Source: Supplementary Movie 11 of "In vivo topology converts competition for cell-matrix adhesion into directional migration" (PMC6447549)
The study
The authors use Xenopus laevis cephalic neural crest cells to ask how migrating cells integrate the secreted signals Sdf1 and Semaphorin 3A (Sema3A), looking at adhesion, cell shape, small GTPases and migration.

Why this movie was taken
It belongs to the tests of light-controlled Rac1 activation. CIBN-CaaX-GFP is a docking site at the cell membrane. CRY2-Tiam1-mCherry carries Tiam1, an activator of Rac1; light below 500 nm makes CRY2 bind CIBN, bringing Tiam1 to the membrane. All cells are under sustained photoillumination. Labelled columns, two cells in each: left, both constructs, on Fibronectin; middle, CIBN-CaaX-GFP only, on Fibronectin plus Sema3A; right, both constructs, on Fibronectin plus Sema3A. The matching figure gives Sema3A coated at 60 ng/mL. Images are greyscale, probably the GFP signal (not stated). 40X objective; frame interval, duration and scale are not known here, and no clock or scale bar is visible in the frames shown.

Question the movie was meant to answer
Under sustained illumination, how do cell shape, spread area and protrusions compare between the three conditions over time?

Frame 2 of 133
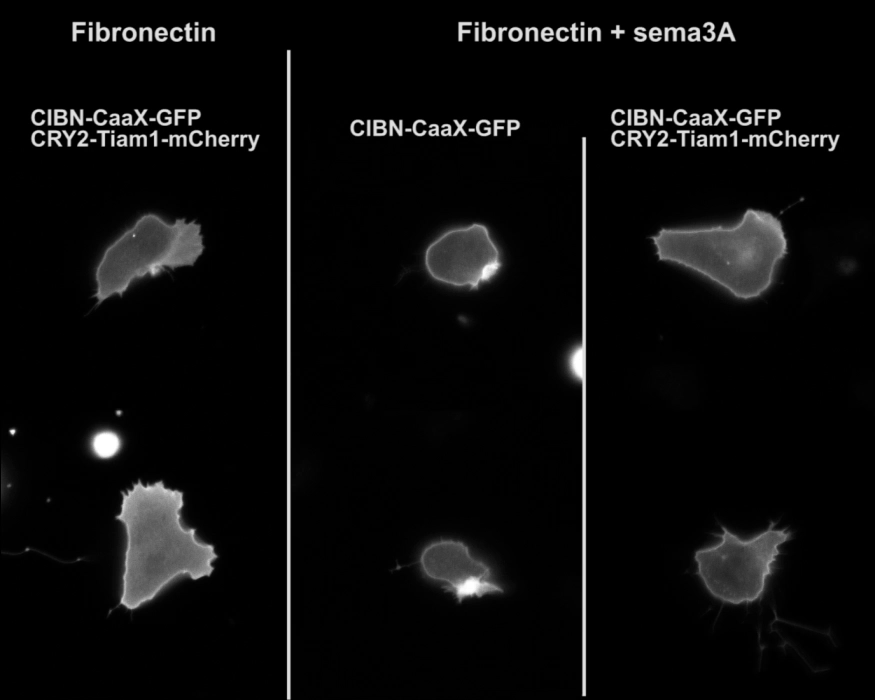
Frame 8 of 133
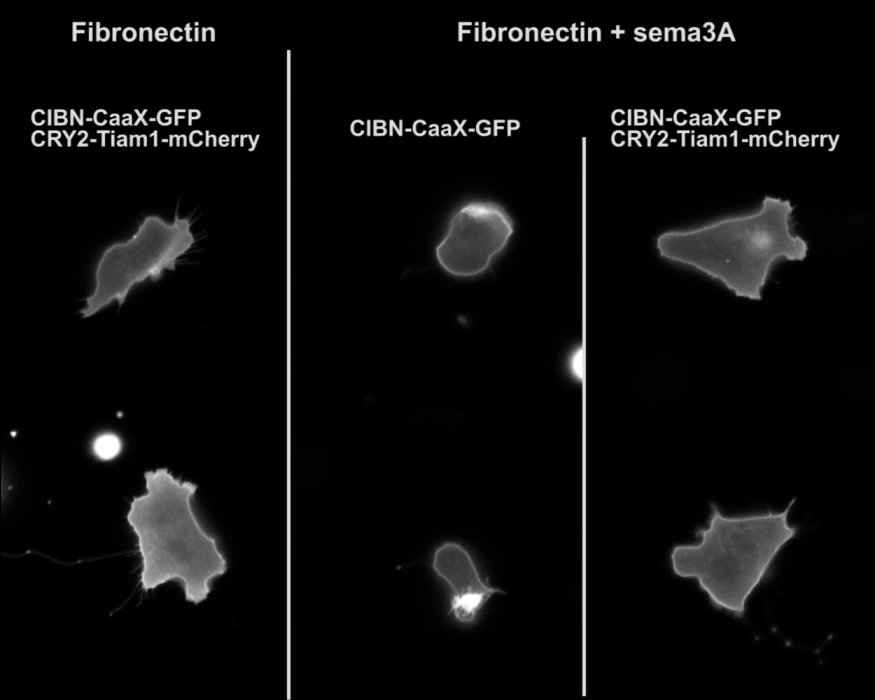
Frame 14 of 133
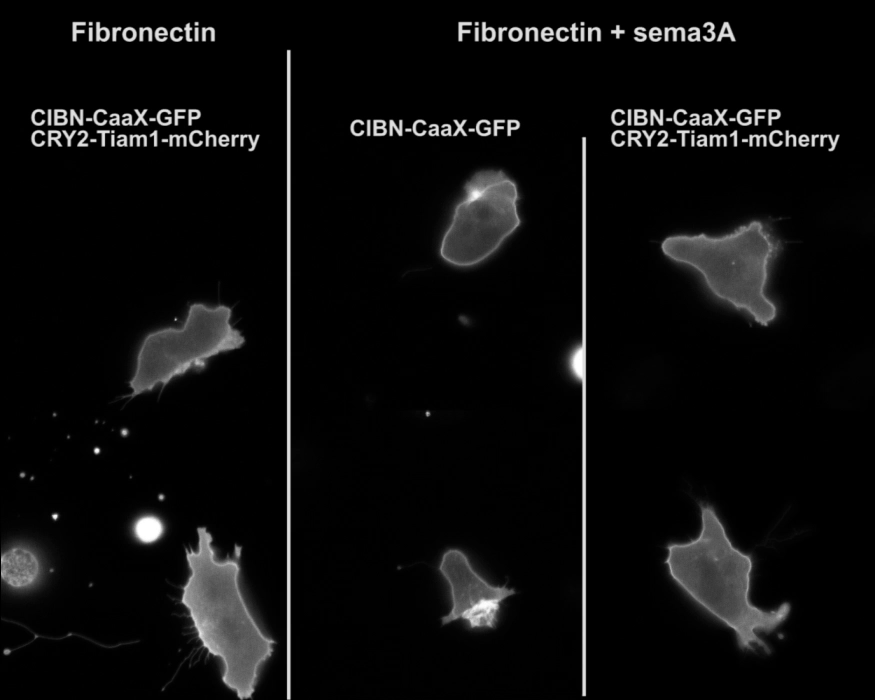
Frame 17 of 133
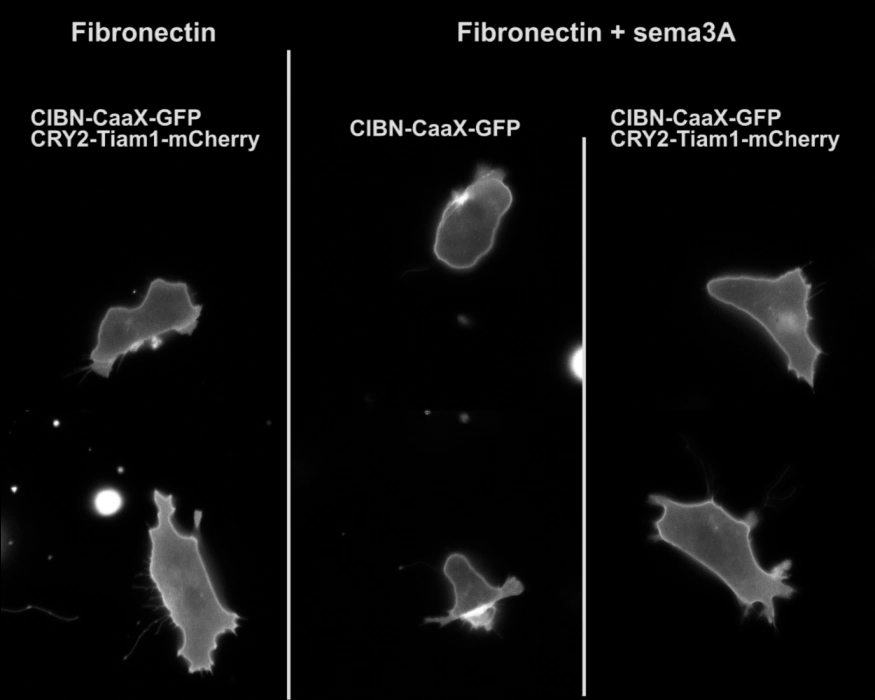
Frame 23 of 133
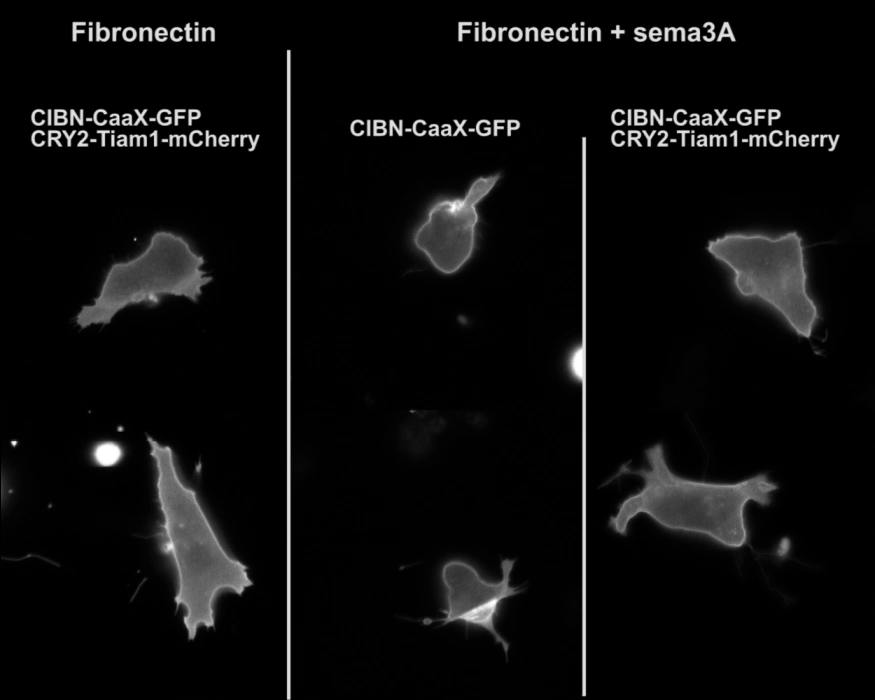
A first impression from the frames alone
The single membrane patch moves around the edge in the same net rotational sense in both cells. Seen: in the upper cell the patch starts at the lower right, passes along the right side to the top by frame 8, wavers between top and upper left through frame 35, then moves to the left and lower left by frame 44. In the lower cell it stays below or to the lower right until frame 26, then goes to the upper right (29), top (32-35) and left side (38-41). Both net paths are anticlockwise as displayed, at different times, so a shared stage or illumination event is unlikely. Inference: under Sema3A the residual activity may form one excitable or contractile domain that travels around the cortex rather than a fixed front. Chance agreement between two cells is quite possible, and the 26-29 step could be a jump to a new patch.

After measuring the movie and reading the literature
Sema3A cells shift one protrusion around their edge
In 2 of 2 rounded frog neural crest cells on the repellent Sema3A, the single bright membrane patch ended about half to two thirds of the way around the edge after 14 minutes, anticlockwise on screen in both, but with reversals and one jump, so neither continuous travel nor a shared direction is shown.

Three tests this claim needs cannot be run here: imaging faster than one per minute, a CIBN-only cell on Fibronectin, and more cells with known image handedness. No actin, Rac or myosin reporter is present in this movie, so cause is untested.

What is seen: cells on Sema3A without Tiam1 are round and small, each with one very bright patch. The file holds 15 images, one per minute, played three times. In 2 of 2 such cells one domain dominates every image, and its angle ends about 235 degrees (upper) and 190 degrees (lower) anticlockwise on screen, whichever intensity cut is used. Debris stays still and the cells' steps are uncorrelated, so stage or illumination is not the cause.

A shared rotation is not supported. The upper patch reverses twice. The lower patch gains only 6 degrees in eight minutes; three thin arms collapse and a minute later a patch lies 89 degrees away. Flipping step signs gives p of 0.06 and 0.086; flipping whole runs gives 0.31 and 0.84. Two cells agree half the time by chance. The one Fibronectin cell with a comparable single zone drifts 60 degrees clockwise, which also speaks against selectivity for Sema3A.

Some real travel is likely. The lower patch moves 24 to 33 degrees per minute for four steps while an attached fibre stays at the lower left, and the upper patch makes five same-way steps.

The patch looks like ruffled, fan-shaped or bleb-like membrane. The simplest reading, an inference, is one unstable protrusive pole that drifts, collapses and re-forms; folded membrane would explain the brightness. Body movement is loosely towards the patch, but that measure shares the body centre and lacks a null.

Movie 8 offers one LifeAct cell on Sema3A. Its lower actin-rich extension fades, blebs appear right and then left, and a new zone grows at the upper left. The vector is near zero before the switch, which favours re-formation, although the angle also shifts gradually by about 80 degrees just earlier. Movies 7, 9 and 10 could not test the idea.

The paper measures area and protrusion size, not direction over time (Fig. 6; text). Fig. 4b shows a Sema3A cell changing side, without comment. The nearest paper opened describes edge waves in poorly attached Dictyostelium; left as new is only the cell type and setting.

So: net shift confirmed in 2 of 2 cells; a movable rather than fixed pole supported; steady travel one episode in 1 of 2; excitable mechanism and Sema3A dependence untested; common sense best taken as chance.

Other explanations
1. Continuous travelling excitable or contractile domain over the whole movie: about 15%. For: the runs just given, each within one cell. Against: stationary phase, reversals, 89 deg step. Needed and not runnable here: imaging faster than 1/min, actin, Rac and myosin reporters. Short episodes of travel remain likely (about 50%). 2. Intrinsic chirality: about 3%. 2 of 2 agree, expected half the time by chance; the one Fibronectin cell with a comparably concentrated zone goes clockwise (-60 deg); handedness unknown. 3. Stage or illumination artefact: under 2%; debris fixed, steps uncorrelated. 4. Rigid rotation of the cell: about 5%; lower cell's fibre stays at lower left while the patch moves about 100 deg; not tested in the upper cell. 5. Brightness is geometry (folded, thick or out-of-focus membrane): likely, untested, and compatible with the best explanation. 6. Selective to Sema3A or low Rac1: not shown. There is no CIBN-only Fibronectin cell in the movie; the upper FN+Tiam1 cell keeps one zone too, and the lower FN+Tiam1 cell has a bright peak shifting roughly 100 deg in the kymograph with nominal net +346 deg, though R falls to 0.24 so that angle is unreliable.

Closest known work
Nearest opened: PMC3305346 (passages): Dictyostelium; curvature and protrusive waves travel along the boundary, clearest without surface contact, about 35 um/min, front to back on alternating sides, absent in non-adherent myosin II null cells. Same: edge activity moving along the boundary of poorly attached cells. Left as new: two Xenopus neural crest cells on Sema3A, one domain, minutes rather than seconds. Also opened in passages: PMC3863412, isolated Xenopus germ cells with bleb-like protrusions, no circling in passages returned; PMC8714065, Xenopus neural crest on Sema3A, slower cells and protrusion collapse via Rac1, no protrusion angle in passages read. Abstract openings only: PMC7380942 (Rac1/RhoA waves), PMC8479871 (excitable waves guided by curvature), PMC12387757 (chiral nuclear rotation). From memory, unchecked: 'circus movements' of blebs in dissociated amphibian embryonic cells and rotating lamellipodia; searches 29, 31 and 32 returned no open paper on them.

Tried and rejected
Treating 133 frames as independent: rejected, exact repeats. Single-threshold artefact: four patch definitions agree within 8 deg in net angle. Stage or illumination event: rejected. Chirality: not supported. Angle measure on the construct-expressing cells: usable in the upper FN+Tiam1 cell (R 0.76-0.90, net -60 deg); unreliable in the other three, where R falls to 0.24-0.51 (nominal net +346, -784 and +18 deg). Movie 8 net sense: undefined, since the vector is 2-5 px long at displayed frames 14, 21 and 31. Movies 7, 9, 10 unusable for this test. Not done: a null for the patch-movement cosine, a test of rigid rotation from interior texture, and a second Sema3A CIBN-only movie (none exists in the set by its legends).

